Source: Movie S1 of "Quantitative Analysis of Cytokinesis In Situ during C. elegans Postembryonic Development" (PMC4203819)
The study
The authors film cytokinesis inside living, anaesthetised C. elegans larvae, mainly in the vulval precursor cells (VPCs), a simple epithelium that goes through three rounds of division in the third larval stage, and measure the size, speed and geometry of the contractile ring.

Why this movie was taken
It is part of the basic description of VPC division, with no RNAi treatment mentioned. It covers the second round, which starts from a row of six VPCs. The worm expresses GFP-tagged non-muscle myosin II (NMY-2), a core component of the contractile ring, under its own promoter. It is the only marker; the frames appear in inverted grey, so darker should mean more myosin. Single panel, side view: anterior is left, the apical side (facing the ventral cuticle) is at the bottom, basal is up. Each frame is a maximum intensity projection of 0.6 µm z slices from a swept field confocal, one every 2 min; the printed clock runs from 0 to 82 min. Scale bar 10 µm.

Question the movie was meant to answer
How does myosin distribution change in space and time as these cells divide within the tissue?

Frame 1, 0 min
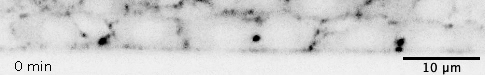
Six vulval precursor cells, probably the daughters of P5.p, P6.p and P7.p, form a one-cell-thick epithelium with their apical surfaces against the ventral cuticle and their basal surfaces facing the body interior. Non-muscle myosin II works with actin here, putting tension on the cortex and junctions between divisions. At cytokinesis, signals from the anaphase spindle activate RhoA at the equator, myosin gathers there into a ring, and the ring pinches the cell in two while the cell stays attached to its neighbours. The movie asks where NMY-2 goes as this happens inside a tissue, including whether the ring closes evenly or toward one side.

At present no cell has an equatorial band or a furrow, so the row is between divisions. NMY-2 is sparse in the cell interiors, with weak, punctate signal along the lateral borders and a thin line at the apical surface. Three borders, alternating along the row, carry a compact, intense focus. That spacing fits the contacts between sisters, so the foci are probably collapsed rings or midbody remnants from round one. They lie nearer the apical than the basal surface, which hints that those rings closed off-centre, though their closure was not filmed. The patchy signal above belongs at least partly to neighbouring tissue.

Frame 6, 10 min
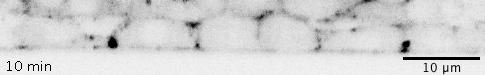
The VPCs are still between rings, but one round-one remnant has left view. The compact NMY-2 focus between the two central cells, probably the P6.p daughters, shifts apically by about 2 min, sits slightly to the posterior side of their border, and is gone by 4 min without dimming first. Such an abrupt loss suggests that it moved out of the imaged slices, perhaps into or around the posterior sister; degradation within 2 min is less likely, since in C. elegans embryos NMY-2 stays on midbody remnants for tens of minutes before it disappears (PMC5087666). The two outer foci persist near the apical surface with only small changes of shape. Because the central focus moved, remnant position is a weaker guide to where the first rings closed than I suggested.

The central sisters now meet along a thin NMY-2-lined border with more myosin at its basal end, consistent with ordinary cortical tension. The posterior sister looks rounded and its pale nuclear area less distinct, possibly an approach to mitosis, but it has no equatorial band.

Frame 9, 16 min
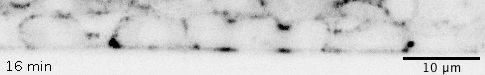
The two central cells, probably the P6.p daughters, have entered cytokinesis, the posterior one about 2 min ahead, which supports the suspicion that it was nearing mitosis. NMY-2 first concentrates mid-cell on the posterior sister's apical cortex at 12 min. By 14 min a basal patch faces it and the anterior sister has its own apical patch, with weaker basal signal. The paired patches are probably the two edges of a ring cut in profile, assembled where RhoA is activated at the equator. Both planes cross the row, so these cells are dividing lengthwise.

By 16 min the posterior cell's basal edge has strengthened and moved inward by nearly 1 µm, while its apical edge has stayed put. The anterior basal edge dips about as far but carries much less myosin. Closure is thus beginning basal-to-apical, perhaps because apical junctions or cuticle attachment resist ingression. The flanking cells have no ring, though the anteriormost looks rounder. Both outer remnants persist. The posterior one now resolves into a round body just posterior to the border and a separate NMY-2 patch that stays at the border's apical end, probably junctional myosin rather than part of the remnant.

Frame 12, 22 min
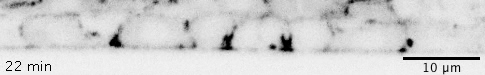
The two central cells complete most of their ring closure, strongly from basal to apical. Between 16 and 20 min each leading basal NMY-2 edge advances about 2 µm down through its cell, roughly 0.5-0.7 µm/min, while the apical edge hardly moves. The posterior ring leads, and both have met or nearly met apical myosin by 20 min. This fits apical junctions anchoring one side of the ring while the basal membrane ingresses, placing the daughters' last connection near the apical surface. NMY-2 becomes denser as the rings shrink, probably because the remaining myosin is packed into less perimeter. By 22 min, two basal prongs on the posterior ring probably mark myosin on the new daughter membranes flanking the furrow. Abscission cannot be judged.

A compact focus, faint at 20 min and strong at 22 min, appears just anterior to the posterior ring, in the cell toward which the central round-one remnant had moved before it vanished. It is probably that remnant re-entering the imaged slices. The flanking cells still lack rings.

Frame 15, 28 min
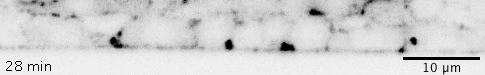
The two central cells have moved past ring closure, and their four daughters are now rebuilding an epithelial row while the spent myosin condenses near the apical surface. The anterior ring compacts first, losing most of its basal extension by 24 min and ending as a small oval focus by 28 min. The posterior one, although it led closure, keeps its two basal prongs until 26 min before flattening into a broader apical patch. NMY-2 is probably leaving the new daughter membranes while persisting around the intercellular bridges. Neither bridge is visibly cut.

The small focus beside the posterior ring fades by 24 min and is lost by 26 min, leaving its link to the old central remnant uncertain. A separate NMY-2 patch appears at the basal face of the posteriormost daughter at 26 min, then intensifies and shifts basally and posteriorly. With no apical partner in this just-divided cell, it probably belongs to overlying tissue, perhaps another dividing cell. The flanking VPCs still lack rings, and both outer remnants persist.

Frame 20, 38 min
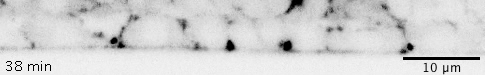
The four central daughters have settled into the post-ring phase, and the flanking VPCs remain between divisions. The posterior NMY-2 patch rounds up between 30 and 32 min, so that it now resembles its anterior counterpart. Both then stay dense and nearly stationary at the apical surface through 38 min. Myosin therefore outlasts fast closure by well over 15 min, probably packed around intercellular bridges anchored near apical junctions, while the new lateral borders carry little. NMY-2 cannot show whether the bridges are sealed. A small NMY-2 body reappears against the anterior side of the posterior focus at 32 min and strengthens by 36-38 min, probably the same body seen beside this ring at 22-24 min moving back into the imaged slices.

At both outer round-one borders a mobile round body is now distinct from an NMY-2 patch fixed at the border's apical end, which suggests a loose remnant beside junctional myosin. The posterior body drifts apically by roughly half a micron and swings back toward its border at 38 min; the anterior body moves less. NMY-2 puncta line the slanting borders more clearly at 38 min, perhaps reflecting cortical tension, but no equatorial patches appear.

The overlying patch arches, splits into lobes and moves away from the epithelium until the edge of the field cuts it off from about 34 min. This resembles a furrow seen partway through closure, so a dividing cell, perhaps in the somatic gonad, remains plausible, though its end point is not visible.

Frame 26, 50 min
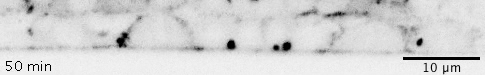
The two inner flanking VPCs, probably the P5.p and P7.p daughters nearest the centre, appear to be rounding toward mitosis. The anterior one's basal contour becomes a clear dome from 44 min, and the posterior one's rises and arches from 46 min. Neither has paired equatorial NMY-2, so cytokinesis has not begun. Mitotic cortical stiffening is the likely cause, though a push from neighbours could contribute.

The small NMY-2 body beside the posterior central focus overlaps it from 40 to 46 min, making the pair look like one elongated mass, then separates on the anterior side by 48 min and lies about 1.3 µm away by 50 min. It is probably the old central remnant, which has come and gone beside this ring, although a piece shed by the new ring is not excluded; the anterior focus stays single.

Both outer remnants loosen from their sites. The anterior one rises about 1 µm basally between 44 and 48 min, then partly returns, while an apical patch stays at its border; the posterior one jumps about 1 µm off its border at 50 min, perhaps inside the posteriormost VPC. The apical patch at the posterior border fades steadily from 44 to 50 min, without following the remnant. The remnants are evidently not firmly anchored, and the border patches are separate structures.

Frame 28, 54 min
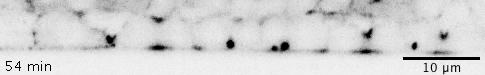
Three flanking VPCs have now entered cytokinesis, so the rounding of the inner pair was indeed mitotic. The posteriormost cell, probably the outer P7.p daughter, leads: by 52 min it carries a flat apical NMY-2 band facing a basal furrow tip. Its inner sister has only a weak pair then, and the inner anterior cell just a faint apical patch that by 54 min faces a V-shaped basal dip. I had not singled out the posteriormost cell as about to divide.

Between 52 and 54 min, the two posterior basal edges advance about 1 µm apically, while the broad apical bands stay put. The basally biased closure of the central cells is thus recurring, which fits apical junctions restraining one side of the ring. Their small basal prongs probably mark myosin on the infolding furrow membranes.

The anteriormost VPC arches basally, probably rounding toward mitosis, but has no ring. The anterior remnant beside it shifts over 1 µm anteriorly, perhaps carried by the border as its dividing neighbour elongates. The central foci persist.

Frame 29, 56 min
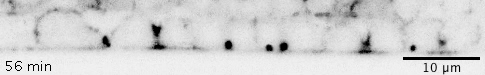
The three flanking rings are now closing fast. In the inner anterior cell, probably a P5.p daughter, the basal NMY-2 edge drives nearly 2 µm apically in 2 min and darkens into a dense wedge with two basal prongs, leaving only a faintly bridged gap of less than 1 µm. Its apical band narrows but barely rises, so this ring repeats the basal-to-apical closure of the central cells, at close to 1 µm/min against 0.5-0.7 µm/min there, though one 2 min step is a coarse measure. The wedge probably combines concentrated ring myosin with myosin on the infolding membranes.

The inner posterior ring has reached its apical band and now overtakes its outer sister, which began first but still shows a gap and weaker myosin. Onset order therefore does not fix the order of closure.

The anteriormost VPC has rounded into a clear, myosin-outlined dome without a ring, strengthening the case for mitosis. The smaller posterior central focus separates further, to about 2 µm from its partner, so it is not firmly tethered there.

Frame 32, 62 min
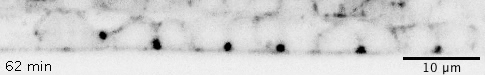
All three flanking rings complete fast closure, and their daughters are now shedding lateral myosin. In the inner anterior cell, probably a P5.p daughter, the basal wedge reaches the apical band by 58 min; at 60 min two NMY-2-lined prongs mark the facing daughter membranes. By 62 min that lining has mostly faded, leaving a compact apical focus and a faint basal notch where the daughters' domes meet. The posterior rings also collapse into apical foci, the outer one smaller and weaker. All five divisions filmed so far end apically, as expected if junctions anchor that side.

The posterior round-one remnant loses most of its signal between 56 and 58 min and is gone by 60 min; the smaller central focus fades at 60 min and is only a faint haze by 62 min. Uptake and degradation is possible, but movement out of the imaged slices is at least as likely, because the posterior loss is abrupt and the central focus has faded and returned before. The anterior remnant persists, moving nearly 1 µm basally.

The anteriormost VPC remains domed. Its faint mid-apical NMY-2 patch at 62 min may be a nascent ring, without a convincing basal partner yet.

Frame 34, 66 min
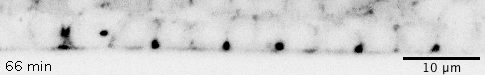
The anteriormost VPC, probably the outer P5.p daughter, has entered cytokinesis, so the faint apical patch at 62 min was indeed a nascent ring and its doming was mitotic. By 64 min NMY-2 forms a dense apical band facing a V-shaped basal furrow tip, which means the basal arc assembled and began folding inward within about 2 min. By 66 min that tip has advanced roughly 1.3 µm apically, leaving a bridged gap of about 1 µm, while the apical band barely rises. All six VPCs thus share basally driven closure, as apical anchoring would predict. The two prongs again probably mark infolding daughter membranes.

The anterior remnant now lies beneath the posterior half's basal dome, anterior to the slanting border. It may have been taken up by that cell, though projection could mislead.

The other five foci remain apical. The inner flanking pair become more compact, while the outer posterior one stays small and weak.

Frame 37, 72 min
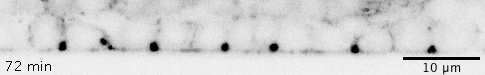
The anteriormost VPC, probably the outer P5.p daughter, completes fast closure, so all six second-round divisions have now closed toward the apical surface, giving a row of probably twelve cells. Its basal NMY-2 wedge advances nearly 1 µm to meet the almost stationary apical band by 68 min, shrinks into a two-lobed mass at 70 min, and becomes one rounded apical focus by 72 min. A faint NMY-2-lined border above it marks where the new daughters meet, so myosin is again mostly lost from the lateral membranes while persisting, probably around the bridge. The other five foci remain compact and apical; abscission still cannot be judged.

The two central foci draw together, from about 6.9 µm apart at 66 min to 6.3 µm at 70-72 min, while the spacings of their neighbours stay nearly constant. The apical faces of the two innermost daughters are therefore probably narrowing, perhaps an early step toward vulval invagination.

The anterior round-one remnant moves about 1 µm apically and now lies along the posterior daughter's sloping border, which weakens my suggestion of uptake. NMY-2 strengthens beside it at the border's apical end from 70 min, where a separate patch had also sat before the neighbours divided. That favours junctional myosin over a remnant fragment, as neighbouring daughters reshape their contact.

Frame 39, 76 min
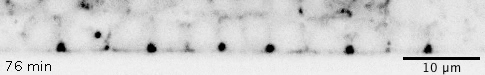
The row of probably twelve cells stays in the post-ring phase, with all six second-round NMY-2 foci dense and held at the apical surface. No new ring appears through 76 min. The central pair's foci have now lasted over 50 min beyond fast closure, so this myosin probably disperses slowly around the bridges or their midbody remnants. In the inner posterior pair, the wispy NMY-2 above the focus fades by 76 min, consistent with the new lateral membranes shedding myosin.

The anterior round-one remnant rises about 1 µm basally, mostly by 74 min, and shifts slightly anteriorly, while the small neighbouring focus stays at the apical end of the border. Their separation favours junctional myosin for the small focus, though a fragment left behind remains possible. With the remnant now beneath the posterior daughter's dome, away from its sloping border, uptake by that cell regains support. Faint apical puncta at other non-sister borders may also mark junctional tension.

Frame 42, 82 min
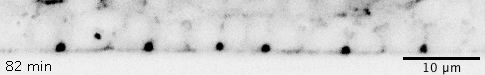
The row of probably twelve cells ends the movie still between divisions, with all six second-round NMY-2 foci dense and apical. The central foci have now persisted for about an hour after fast closure. Myosin therefore moves through a quick basal-to-apical phase and then a long retention, probably around bridges or midbody remnants; whether the bridges are cut remains unresolved.

The two central foci keep converging, to about 6.0 µm apart by 82 min. The more posterior foci shift anteriorly by about 0.5 µm together while the anteriormost barely moves, and the spacings on either side of the central pair hold steady. Whole-body drift alone would not give this pattern; the innermost daughters are probably narrowing apically. Elsewhere, vulval morphogenesis is described as starting with apical constriction and invagination of the primary vulF cells (PMC8783044), and these daughters would be their precursors, but this link is a guess.

Lateral myosin is more changeable. The forked signal above the inner posterior focus strengthens again at 78 min, splits, and nearly disappears by 82 min, so I called its loss too early at 76 min. This probably reflects fluctuating cortical myosin between the daughters. The small focus at the anterior border weakens and spreads into a faint apical smear by 82 min, which favours junctional myosin, while the nearby round-one remnant stays compact beneath the posterior daughter's dome.

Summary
Six VPCs, probably the P5.p, P6.p and P7.p daughters, divide lengthwise while remaining in a one-cell-thick epithelium, leaving a row of probably twelve cells. Between divisions, NMY-2 is sparse: weak cortical and border signal, plus compact remnants probably left from round one and, at two borders, a separate apical patch that is probably junctional. In each dividing cell, NMY-2 then gathers at the equator, presumably where the spindle activates RhoA, and powers ring constriction with actin.

The central pair assemble rings at 12-16 min and close by about 20 min. Three flanking cells follow at 52-58 min, and the anteriormost VPC at 62-68 min. Some flanking cells visibly dome beforehand, consistent with mitotic rounding. In every cell the basal edge sweeps apically, at about 0.5-1 µm/min where measured, while the apical edge barely moves. Apical junctions probably restrain that side. The daughters then lose most lateral myosin, but an apical focus remains, probably around the intercellular bridge, and all six persist at 82 min. Abscission cannot be judged.

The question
The movie answers the question clearly for the side-view distribution of myosin. NMY-2 moves from sparse cortex to paired apical and basal equatorial patches (12-16, 52-54 and 62-64 min). The basal patch then travels toward a nearly stationary apical band (16-20, 54-58 and 64-68 min), and myosin condenses into a lasting apical focus. The 54 min frame shows three rings partway closed; 66 min shows the last ring closing beside five finished foci.

It answers only partly why. No junction, membrane or RhoA marker tests apical anchoring, the profile view hides asymmetry across the cell's width, and denser signal cannot separate recruitment from packing into a smaller ring.

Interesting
1. The central pair divide about 40 min before the first flanking cells, and the outer P5.p daughter lags its sister by about 10 min. Vulval fate signalling may set cell-cycle timing. The order is certain in this animal, the cause a guess. Time divisions in several worms, then in LIN-12/Notch or EGF-pathway mutants.

2. Round-one remnants are mobile and long-lived. The central one vanishes abruptly at 4 min, but a similar body reappears beside the posterior central ring at 20-24 min and again from 32 min, fading to a haze by 62 min; the posterior one is lost between 56 and 60 min; the anterior one lasts to 82 min beneath a daughter's dome. The central bodies are probably one remnant moving in and out of the imaged slices, so disappearance is not proof of degradation. In C. elegans embryos midbodies are released, engulfed and then degraded (PMC5087666); whether VPCs do the same needs full-depth imaging with membrane and lysosome markers, and engulfment mutants such as *ced-1*.

3. Order of onset does not predict order of completion: the inner posterior ring overtakes its outer sister, which has weaker myosin. Myosin load or cell shape may set the rate. One pair at 2 min intervals is thin evidence. Faster volumetric imaging with a membrane marker, plus partial NMY-2 depletion, could separate these causes.

4. The two central foci converge, from about 7.5 µm apart at 28 min to 6.0 µm at 82 min, fastest after 66 min, while the neighbouring spacings measured from 62 min hold steady. The innermost daughters may already be narrowing apically ahead of invagination, which is known to begin with apical constriction of the vulF cells (PMC8783044). The convergence is measured, its cause a guess; an apical junction marker would test it.

